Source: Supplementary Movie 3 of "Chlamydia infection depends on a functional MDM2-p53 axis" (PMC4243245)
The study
The authors infect cultured human cells with Chlamydia trachomatis L2, a bacterium that grows inside host cells in a compartment called an inclusion, and follow the host protein p53 by live imaging and biochemistry, with and without drugs.

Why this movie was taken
It is the chloramphenicol condition of the live imaging series. Chloramphenicol (10 µg/ml) blocks bacterial protein synthesis. The cells are MCF7 reporter cells expressing p53-Venus (from a constitutive metallothionein promoter; nuclear Venus is measured, shown green) and mCherry-53BP1 (53BP1 is a DNA damage response protein; red), over brightfield. Infection was at MOI 0.5, so infected and uninfected cells can share a field; infected cells are recognised by inclusions in brightfield. Single panel. Imaging began 24 h after infection, one frame every 20 min; the printed clock (h:min) runs from 00:00 to 24:40. Scale not stated. The paper does not explain the bright green patches outside nuclei.

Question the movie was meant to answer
With chloramphenicol present, what do the p53-Venus signal and the inclusions do over time in infected and uninfected cells?

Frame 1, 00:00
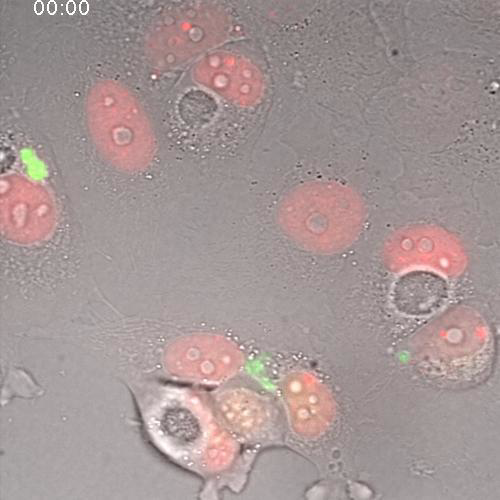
These human MCF7 cells share the field with *Chlamydia trachomatis*, which replicates inside a membrane-bound inclusion and depends on its host staying alive. Normally MDM2 marks p53 for proteasomal destruction, and stress such as DNA damage lets p53 accumulate and drive cell-cycle arrest or death. Because a constitutive promoter makes p53-Venus, changes in nuclear Venus should mainly report protein stability. mCherry-53BP1 fills nuclei and gathers into foci at damaged DNA. Chloramphenicol stops bacterial ribosomes, so the experiment asks whether inclusion growth and any effect on p53 need new bacterial proteins; it can also inhibit mitochondrial ribosomes.

At 24 h after infection, the bacteria have already built sizeable inclusions: at least three cells hold a rounded, granular one, and in two of these it presses the nucleus into a curve. The bacteria therefore probably grew before the drug acted. Nuclear p53-Venus is clear only in two neighbouring cells of the lower cluster, neither with an obvious inclusion. It is undetectable in most other nuclei, infected or not, so low p53 alone does not identify infection. A few nuclei carry bright 53BP1 foci, with and without inclusions, suggesting some background damage. Intense Venus patches beside nuclei may be aggregated reporter or autofluorescence, and should not be counted as nuclear p53.

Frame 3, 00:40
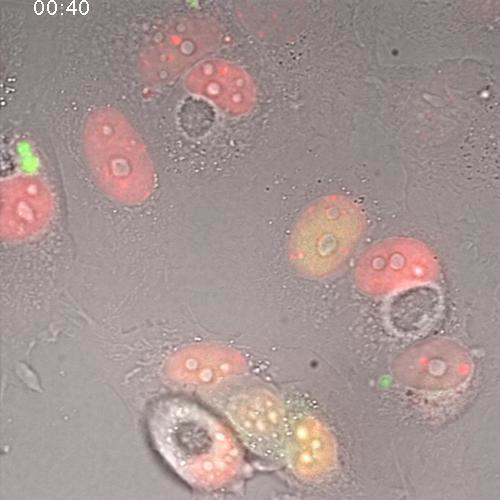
P53 is accumulating in some cells without a visible inclusion, and quickly. The isolated central nucleus had no detectable p53-Venus at the start, shows it clearly by 00:20 and is brighter by 00:40. Venus also strengthens in the rightmost nucleus of the lower cluster and more weakly in its upper nucleus. With a constitutive promoter, this probably reflects slower MDM2-driven degradation. In the central nucleus, small 53BP1 foci become evident near the edge as p53 rises, so DNA damage signalling is a plausible trigger. In other MCF7 work, p53 rises in pulses lasting hours, including spontaneous ones, so a drug effect need not be invoked.

The response is not shared by all: the elongated uninfected nucleus stays low, as do the nuclei beside the clearest inclusions. Those inclusions barely change in size, but 40 minutes is too short to demonstrate a growth block. The infected cell in the cluster retracts its extensions and rounds up, without visible lysis.

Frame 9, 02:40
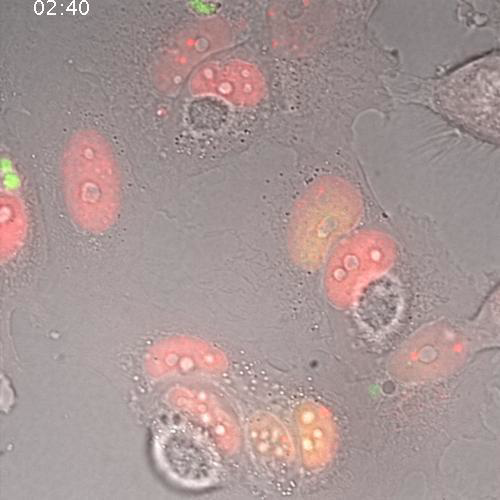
The central uninfected cell completes most of a p53 pulse: nuclear Venus climbs to a peak at about 01:40 to 02:00, then drops sharply over the next 40 minutes, though some remains. Venus does not build up in its cytoplasm, so rapid degradation is more likely than export. With constitutive reporter synthesis, the fall suggests restored MDM2 activity: in other work, p53 induces MDM2, which then drives p53 destruction. Thus chloramphenicol does not abolish this turnover here. Its 53BP1 foci are less conspicuous by the end, so easing damage signalling could contribute.

The pulses are not synchronous. Weak Venus fades from the upper cluster nucleus, while the rightmost one stays positive. Nuclei beside clear inclusions remain without detectable p53, but they never showed a pulse whose loss could be compared.

The rounded infected cell partly respreads and its nucleus flattens beside the inclusion, so its rounding was not terminal. The two other clear inclusions show no sustained enlargement, compatible with restrained bacterial growth.

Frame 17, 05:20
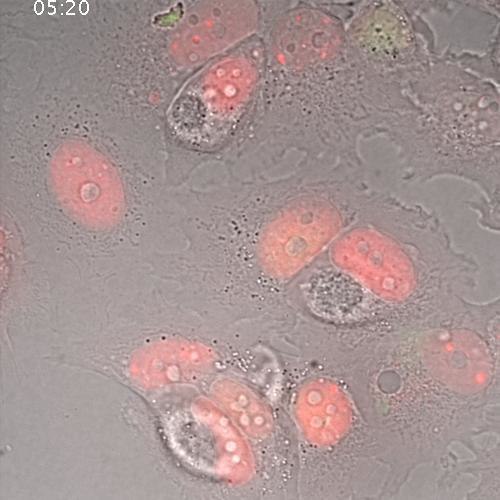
P53 is now falling in a second uninfected cell. The rightmost nucleus of the lower cluster, strongly Venus-positive at 02:40, dims mainly by 03:40 and keeps only a trace by 05:20, and its weakly positive neighbour fades too. The central cell reaches a low near 03:40, then regains a faint signal from about 04:00, well below its first peak. That hints at a small second pulse, as expected if p53 and MDM2 keep cycling, but it is close to frame-to-frame variation.

53BP1 foci do not predict p53: two upper nuclei and the cell on the right keep large foci without clear nuclear Venus. The Venus haze beside that right-hand nucleus looks mostly cytoplasmic.

Nuclei beside inclusions still show no pulse. Their hosts stay mobile and unlysed: the central infected cell flattens, the lower one extends while its nucleus curves around the inclusion, and the upper one contracts. The central inclusion looks broader, but host flattening could explain this as well as bacterial growth.

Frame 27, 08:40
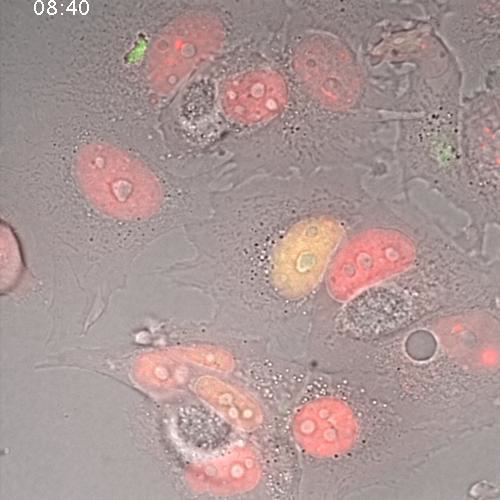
P53 is rising in a second, slower pulse in the central uninfected cell. Its nuclear Venus climbs gradually from 05:20 and by 08:40 is the brightest nuclear signal in the field, although it reaches only about half the first peak. The faint recovery from 04:00 was therefore probably the start of this pulse. It comes more than six hours after the first peak, close to the roughly 5.5 h rhythm of damaged mammalian cells, where the second peak is also lower, attributed to MDM2 already being raised (PMC11965341). Clear 53BP1 foci do not accompany this rise, which weakens, but does not exclude, ongoing DNA damage as its trigger.

Weak Venus also returns in the middle and upper lower-cluster nuclei, mainly near 08:40, while the rightmost stays low. The infected cell touching the pulsing one remains without detectable nuclear p53, but so does the elongated uninfected cell, so infection alone cannot explain low p53.

The three clear inclusions change shape as their hosts move and nuclei shift, without obvious sustained enlargement. This fits chloramphenicol restraining bacterial growth, and none of these hosts lyses.

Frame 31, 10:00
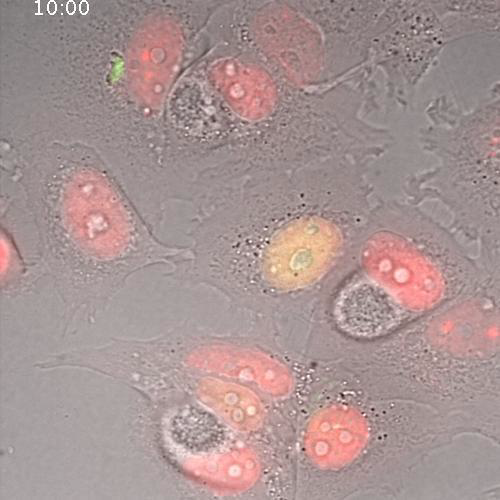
P53 degradation stays slow in the central uninfected cell, holding its second pulse on a plateau. Nuclear Venus remains high from 08:40 to 10:00, without the sharp drop that followed the first peak. This pulse is therefore broader, about seven to eight hours after the first; MDM2 feedback has probably not yet caught up. No prominent 53BP1 foci accompany it.

In the lower cluster, the upper nucleus loses most of its weak Venus after 09:20, while the middle one keeps its signal. The rightmost nucleus gains only a faint tint by 10:00, too little to call a new pulse. These uninfected neighbours thus keep regulating p53 independently under chloramphenicol.

The central infected host pulls away from the pulsing cell, and its inclusion becomes rounder and more compact rather than clearly larger. Its nucleus still shows no detectable p53. The upper inclusion broadens as its nucleus shifts, so this could be reshaping rather than bacterial growth. No visibly infected host lyses.

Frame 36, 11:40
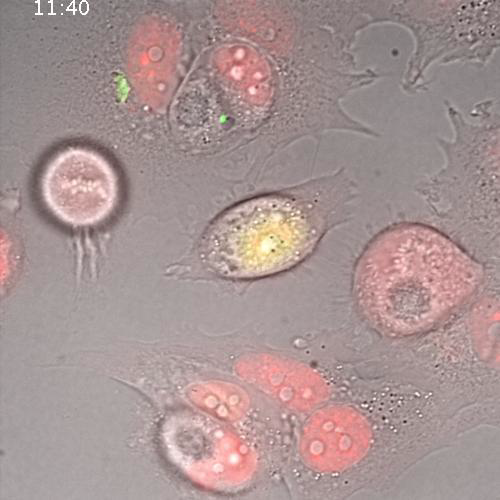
Two cells with undetectable p53 enter mitosis, one of them infected. The elongated uninfected cell condenses its chromatin and rounds up by 10:40, then aligns chromosomes on a metaphase plate from 11:00 to 11:40, without separating them yet. The central infected host follows: its nucleus turns granular at 11:20, and by 11:40 53BP1 has spread through a rounded cell, as expected when the nuclear envelope breaks down. Its inclusion stays intact, so probable mitotic entry is compatible with infection here. Low p53, with little p21, may permit this, but two cells cannot establish cause.

The p53-high neighbour instead contracts sharply at 11:40, its nuclear outline blurring. Cell thickening may exaggerate its brighter Venus; early death or mitotic entry are both possible. Venus weakens in the middle lower-cluster nucleus.

No inclusion clearly enlarges. The bright Venus speck beside the upper inclusion sits in a small dark body outside the nucleus, so it is not evidence of nuclear p53.

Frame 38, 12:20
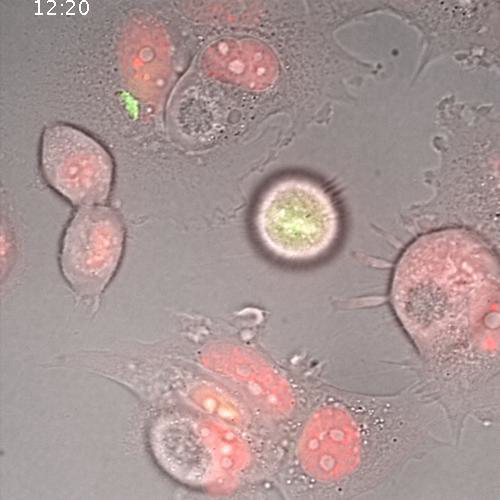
The elongated uninfected cell completes mitosis quickly. By 12:00 it has separated into two daughters joined by a narrow bridge, and by 12:20 they are respreading while 53BP1 re-enters compact regions, as expected when nuclei re-form. Neither daughter shows detectable nuclear p53.

The p53-high cell is probably entering mitosis too, rather than dying. It rounds smoothly on retraction fibres without blebbing, Venus disperses through it at 12:00, and a bright central band resembling a metaphase plate appears by 12:20. That weakens my suggestion that low p53 permitted mitosis: this p53 pulse did not block entry.

The infected host remains rounded, with diffuse 53BP1 and an intact inclusion, but forms no clear plate. It could be in prometaphase; chlamydial spindle disruption, reported elsewhere, is one possible cause of delay.

Venus rebounds in the compressed middle nucleus of the lower cluster, though thickening may contribute. The lower inclusion looks broader, but one interval of host reshaping cannot establish bacterial growth.

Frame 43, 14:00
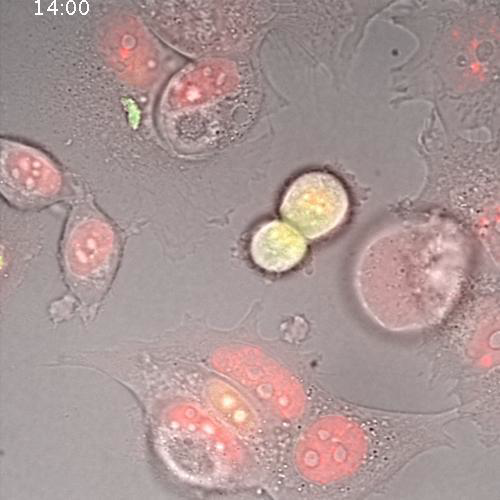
The infected host that entered mitosis now dies without dividing. It stays rounded with a recognisable inclusion and never separates chromosomes, but by 13:20 its 53BP1 has begun to gather into a smoother region holding rounded bodies. It may therefore be re-forming a nucleus and leaving mitosis undivided; premature mitotic exit is reported for other Chlamydia-infected cells (PMC3538680). By 13:40 it collapses into blebs, and by 14:00 a large, pale balloon has swollen from it, 53BP1 has faded and the inclusion is no longer distinguishable, suggesting membrane failure. Death about two hours after mitotic entry points to mitotic failure, though inclusion rupture or drug stress could contribute. No p53-Venus rise precedes it, so a p53 surge is unlikely to be the trigger.

The p53-high neighbour instead divides between 13:20 and 13:40. Both daughters inherit Venus, and 53BP1 begins concentrating again by 14:00, so high p53 did not prevent division.

The earlier daughters have rebuilt nuclei with nucleoli but without detectable p53. Venus persists in the middle lower-cluster nucleus. The lower inclusion's apparent broadening is not sustained, favouring host reshaping over bacterial growth.

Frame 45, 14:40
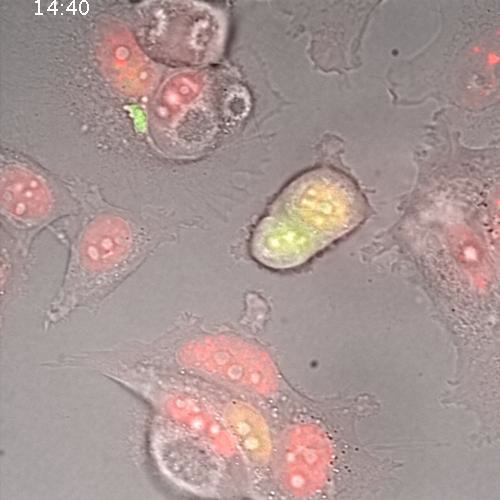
The p53-high division is producing two re-formed nuclei, and both keep p53. By 14:40 each has nucleoli and concentrated Venus. 53BP1 is stronger relative to Venus in the upper nucleus, so the two may already differ in protein import or turnover. The cleft between the daughters has become indistinct, as happens when rounded daughters press together while respreading; furrow regression cannot be excluded yet.

Another cell without visible p53, at the upper edge, divides quickly: its chromosomes appear to gather centrally at 14:20 and have separated into two masses by 14:40. Chloramphenicol therefore leaves host division running, in contrast to the infected cell that failed to divide, whose swollen corpse lifts away at 14:20 and is gone by 14:40.

The upper infected host contracts, and a vacuole beside its inclusion becomes sharply rimmed; whether it holds bacteria is unclear. The lower inclusion looks broader again, but its host is still reshaping. Both nuclei remain without detectable p53, while the middle lower-cluster nucleus stays Venus-positive.

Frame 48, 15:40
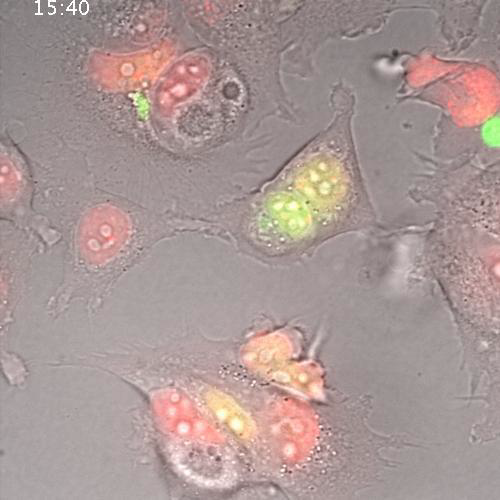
The two daughters of the p53-high division respread as a tightly pressed pair. Their nuclei lie within one outline with no cleft resolved, but cells this close can simply overlap, so the outline does not show whether cytokinesis failed. Venus stays high in the lower nucleus and strengthens relative to 53BP1 in the upper one, so p53 outlasts division. A few small 53BP1 spots dot both nuclei, making mild damage after mitosis a possible sustaining signal. The p53-negative cell at the upper edge flattens with separate nuclei.

In the lower cluster, the upper uninfected cell gains weak Venus by 15:00, before its shape changes, then contracts abruptly: its nucleus folds at 15:20, and by 15:40 the cell is a crumpled, refractile body. Nucleoli remain, arguing against mitosis; contraction, detachment or early death are all possible. Compaction may exaggerate its Venus but cannot explain its first appearance. The middle nucleus brightens further as it narrows.

Neither clear inclusion enlarges; the lower one becomes more compact, again favouring reshaping over growth. Both adjacent nuclei still lack detectable p53. At the right edge, the intense Venus sphere lies outside the contracted, 53BP1-rich cell's nucleus.

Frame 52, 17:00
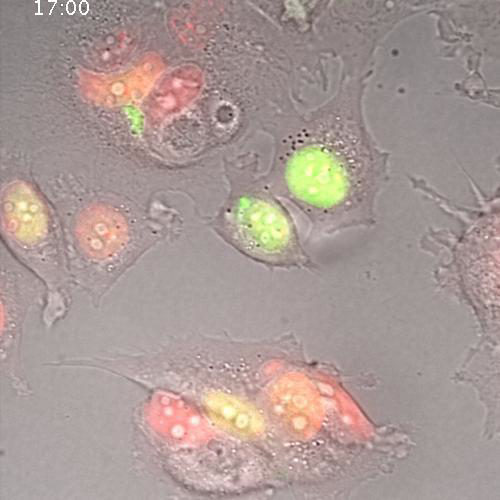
Both daughters of the p53-high division are now clearly separate, with a boundary visible between their membranes by 17:00, so cytokinesis succeeded despite high p53. The upper daughter builds p53 steadily from 16:00 until its nucleus is the brightest in the field, overtaking its sister, which stays high. Sisters from one mother can thus regulate p53 differently, probably through unequal MDM2 activity. Obvious 53BP1 foci do not accompany the rise, though strong Venus could hide small ones.

p53 also appears by 16:40 in a cell at the left and more weakly by 17:00 in its neighbour, probably the earlier p53-negative daughters. The rightmost lower-cluster nucleus starts its own rise, though overlap may contribute, and the middle nucleus reaches its strongest Venus so far.

The crumpled upper cluster cell survives: it squeezes past its neighbour with a deformed nucleus. Its weak Venus is nearly gone by 17:00 although the nucleus is still compressed, so a small, brief p53 rise fits better than compaction alone.

The inclusions are reshaping without sustained enlargement, and their hosts' nuclei still show no clear p53.

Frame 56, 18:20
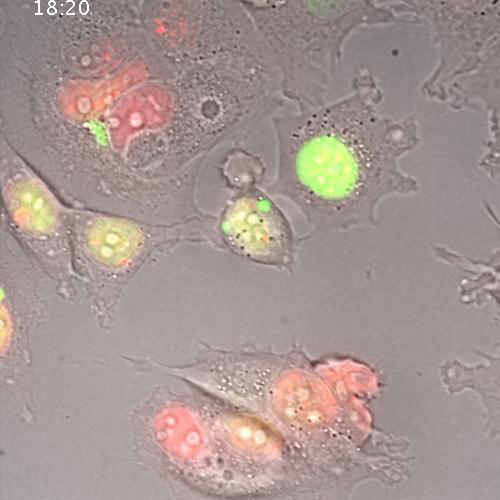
The sisters of the p53-high division now diverge. The upper one holds intense nuclear Venus throughout, while the lower one loses about a third of its Venus by 18:20, its 53BP1 becoming relatively more prominent. The lower cell was contracting, which should concentrate signal rather than dim it, so MDM2-driven degradation has probably resumed there first. It throws out and retracts lobes, but its nucleus stays intact. Two compact Venus bodies outside this nucleus stay bright as nuclear p53 falls, suggesting aggregates protected from turnover, or autofluorescence.

In the left-hand pair, the weaker cell gains p53 steadily and nearly matches its partner by 18:20. Both carry one or a few 53BP1 foci, so local DNA damage is a plausible trigger. The nucleus at the left edge gains Venus too. In the lower cluster, the rightmost nucleus completes its rise by 17:40 to 18:00, now without overlap, and has fallen by 18:20; the middle one also dims, each on its own schedule.

The once-crumpled cluster cell contracts again, folding its nucleus without a clear p53 rise.

The upper inclusion indents its nucleus and the lower becomes less distinct as its host reshapes. Neither enlarges, and neither host's nucleus shows clear p53.

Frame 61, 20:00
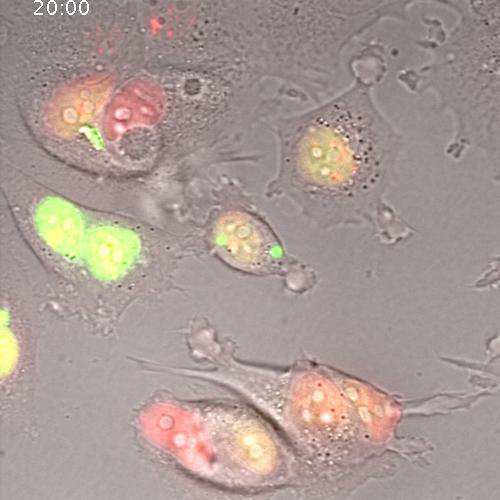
P53 degradation resumes in the upper daughter of the p53-high division: nuclear Venus falls steadily from 18:40 and is only moderate by 20:00, ending a pulse of roughly four hours. Its sister turned down earlier, so they run similar pulses out of step, probably because MDM2 feedback engaged at different times. As Venus fades, 53BP1 foci become visible along the nuclear edge, so strong Venus may have hidden damage signalling during the rise.

The left-hand pair instead climbs together to the brightest signal in the field, nearly in phase, perhaps reflecting shared history or damage. The two nuclei come to touch, but overlap makes cell fusion unproven. The left-edge nucleus also brightens, and the nucleus next to the upper infected one gains Venus. The middle lower-cluster nucleus turns up again from 19:40, starting another pulse beside a silent infected neighbour.

The upper infected nucleus shows no such rise, and its inclusion becomes rounder within the nuclear notch without enlarging. The lower infected nucleus elongates and becomes ragged on one side, with patchy 53BP1 and no clear p53; folding or early nuclear injury is possible.

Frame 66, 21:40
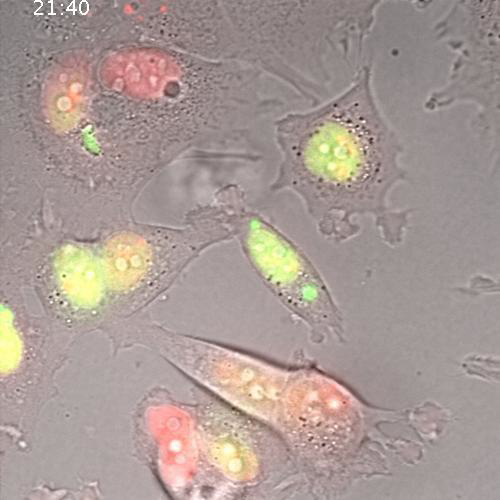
Two sisters of the earlier p53-high division restart p53 accumulation almost together. In the upper daughter, nuclear Venus keeps falling to a low near 20:40 while 53BP1 foci become clearer, then climbs from about 21:20. Its sister, now elongated, rises more strongly from about 21:00. MDM2-driven degradation has probably weakened again in both, as expected of repeated feedback pulses. Foci precede the rise in the upper daughter, so persistent damage may feed it.

The left-hand pair instead loses synchrony. The right nucleus drops steeply from 21:00 to moderate Venus, while its partner dims less. A shared cytoplasm would tend to even out p53, so this weakens the fusion idea without excluding it.

The upper infected nucleus moves off its inclusion and loses its notch; the inclusion becomes flatter and less distinct, without enlarging. The lower infected nucleus regains a smooth outline, so its raggedness was probably folding, not injury. Neither shows clear p53.

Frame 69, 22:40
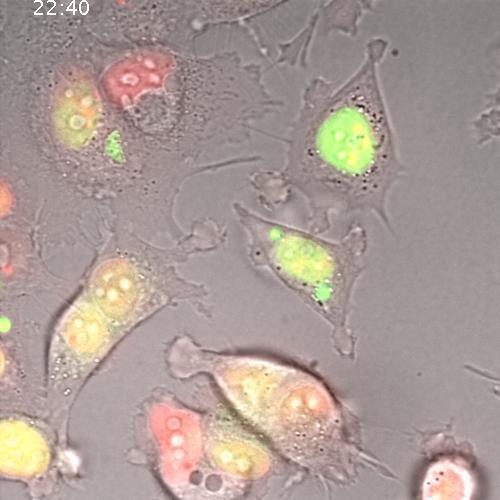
P53 is now building strongly in the upper daughter of the p53-high division, while its sister reaches its peak earlier. The upper nucleus gains Venus in every frame until it is the brightest in the field, consistent with MDM2-driven degradation staying weak. The sister peaks near 22:20 and is only slightly dimmer at 22:40 as its cell broadens, so flattening alone could explain that small change.

In the left-hand pair, the brighter nucleus loses about a third of its Venus by 22:20 and its dimmer partner also falls, bringing the two closer together. They lie within one smooth outline with no clear boundary, so a shared cytoplasm is possible, but separate MDM2 pulses in overlapping cells would look the same. In the lower cluster, Venus stays clear in the middle and deformed cells' nuclei, beside the silent infected one.

The upper inclusion notches its host's nucleus again from 22:00 and becomes compact and distinct, so its earlier flattening was reversible reshaping rather than loss. The nucleus still shows no clear p53, although its neighbour's Venus strengthens. The lower infected nucleus also shows no clear p53, with rounded vacuoles beside it whose contents are unclear.

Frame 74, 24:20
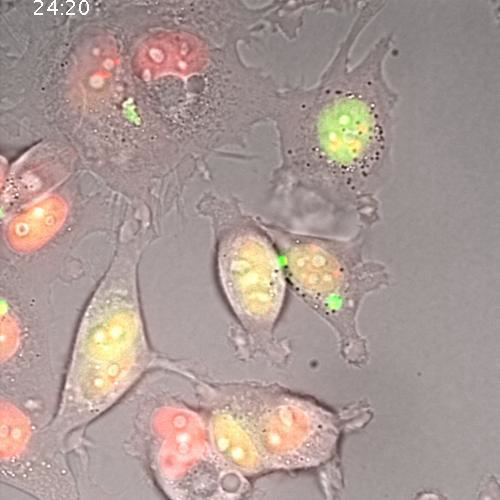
P53 degradation resumes in both sisters of the p53-high division, ending their second pulses out of step. In the earlier-peaking sister, Venus drops mostly by 23:20, more than halving, and stays low relative to 53BP1, so real p53 loss, rather than flattening, explains its dimming. The upper daughter peaks near 23:00, about five hours after its previous peak, then begins to fall by 24:20 while 53BP1 foci reappear. This rhythm fits working p53–MDM2 feedback under chloramphenicol. The lower-left cell and the upper infected cell's neighbour also lose Venus, the latter despite a bright 53BP1 focus.

The left-hand nuclei move together as their shared outline flattens, then narrows. One binucleate cell or an overlapping sister pair would both fit, and compaction may explain their rebrightening. The Venus-positive deformed cluster cell detaches and migrates to the earlier-peaking sister.

The upper inclusion still notches its host's nucleus, and granular material reappears beside the lower, now bilobed one. Neither shows sustained inclusion growth or clear nuclear p53. Both have stayed silent for a day while their closest uninfected neighbours pulsed. That fits low p53 linked to infection, but two cells cannot establish it.

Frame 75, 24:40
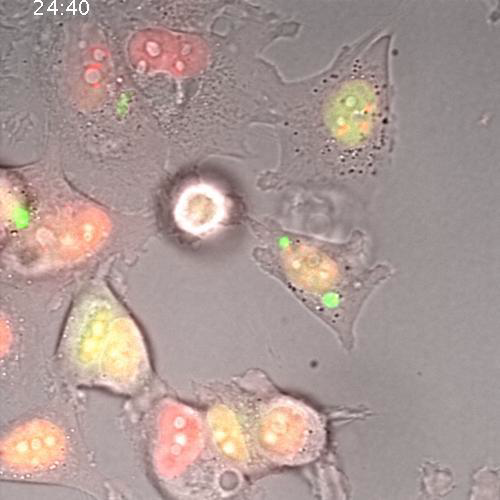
The Venus-positive migrant beside the earlier-peaking sister abruptly loses adhesion and rounds into a refractile ball, still tethered to its neighbour by thin fibres. Its smooth outline, without blebs, fits mitotic rounding. However, glare hides the chromosomes, and this cell has crumpled and respread before, so detachment or early death remain possible.

p53 degradation continues in the upper daughter of the p53-high division: nuclear Venus drops sharply and 53BP1 foci stand out. The left-hand nuclei shift from stacked to side by side inside one compact outline, both Venus-positive; whether this is one cell or two stays open. The lower-left nucleus seems to regain Venus, but one frame cannot establish a new pulse. A cell entering at the left edge carries weak nuclear p53 and a dark granular body near a Venus patch; I cannot tell whether that body is an inclusion.

The upper infected nucleus keeps a shallower notch as its inclusion becomes indistinct, and the lower infected nucleus becomes less bilobed. Neither gains clear p53. Over this movie, chloramphenicol leaves p53 pulsing in uninfected cells, while the followed inclusions show no sustained growth and their hosts stay without a clear p53 pulse.

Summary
In these MCF7 cells, p53-Venus is made constantly, so its nuclear level should mainly report MDM2-driven destruction. Uninfected cells regulate p53 in asynchronous pulses, as expected if p53 induces MDM2. The central uninfected cell peaks at 01:40–02:00, falls, and holds a second pulse of about half that height at 08:40–10:00. It divides at 13:20–13:40 while p53-positive. Both daughters pulse twice, out of step; the upper turns down from 18:40 and peaks again near 23:00. The left-hand nuclei, probably daughters of an initially p53-negative cell that divided by 12:00, rise from 16:40 and are brightest near 20:00. 53BP1 foci accompany some rises but do not predict them.

Three infected cells start with sizeable inclusions. Their hosts move and the inclusions change shape without sustained enlargement, consistent with blocked bacterial protein synthesis. One infected host rounds up around 11:40, fails to divide and dies at 13:40–14:00. The other two survive to 24:40, their inclusions less distinct, without clear nuclear p53.

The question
Partly answered. In uninfected cells, nuclear p53-Venus pulses and recovers repeatedly under chloramphenicol (08:40, 20:00, 24:40). In the three clearly infected cells, nuclear p53 shows no clear pulse for as long as each is followed, including beside strongly positive neighbours (08:40, 14:40, 20:00). Inclusions broaden only transiently. In the study's untreated movie, by contrast, a followed inclusion roughly doubles in diameter in 13 h, so the growth block is probably the drug's effect. Infected nuclei followed in that movie also become or stay p53-low, so the drug does not visibly restore p53 within a day in the cells here. The reporter can work in infected cells: with Nutlin-3a, which blocks MDM2, infected nuclei in the companion movie become Venus-positive. MDM2-driven destruction may therefore outlast new bacterial protein synthesis. But each condition is one field with few infected cells, and some uninfected cells were also silent for many hours.

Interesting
1. p53 becomes more widespread and often stronger late: compare 00:00 with 20:00. Venus-positive nuclear area rises from at most about a fifth in the first hours to about half, and stays near a fifth or less in the untreated movie. Accumulated drug stress could explain this; light dose, local history or changed reporter expression remain possible. I am fairly sure of the trend, not its cause. Vary light and drug separately, and measure reporter mRNA and endogenous p53.

2. The infected cell fails mitosis and dies without a visible p53 rise, while three uninfected cells divide. By 13:20 its 53BP1 begins to gather again, hinting at exit from mitosis without division; spindle defects and premature mitotic exit are known in infected cells (PMC3538680). In the untreated movie an infected cell also rounds near 16:00 and has not divided by 20:40, so the drug may not be needed. Confidence is low. Image tubulin, chromosomes and inclusion membrane in many infected and uninfected cells, with and without drug.

3. A p53-high cell divides, and its daughters inherit p53 but then pulse out of step. Spontaneous pulses can leave p21 low (PMC3218058), which could let division proceed, and MDM2 may differ between sisters. The division and divergence are clear; the mechanism is a guess. Follow p21 and MDM2 reporters through many divisions.

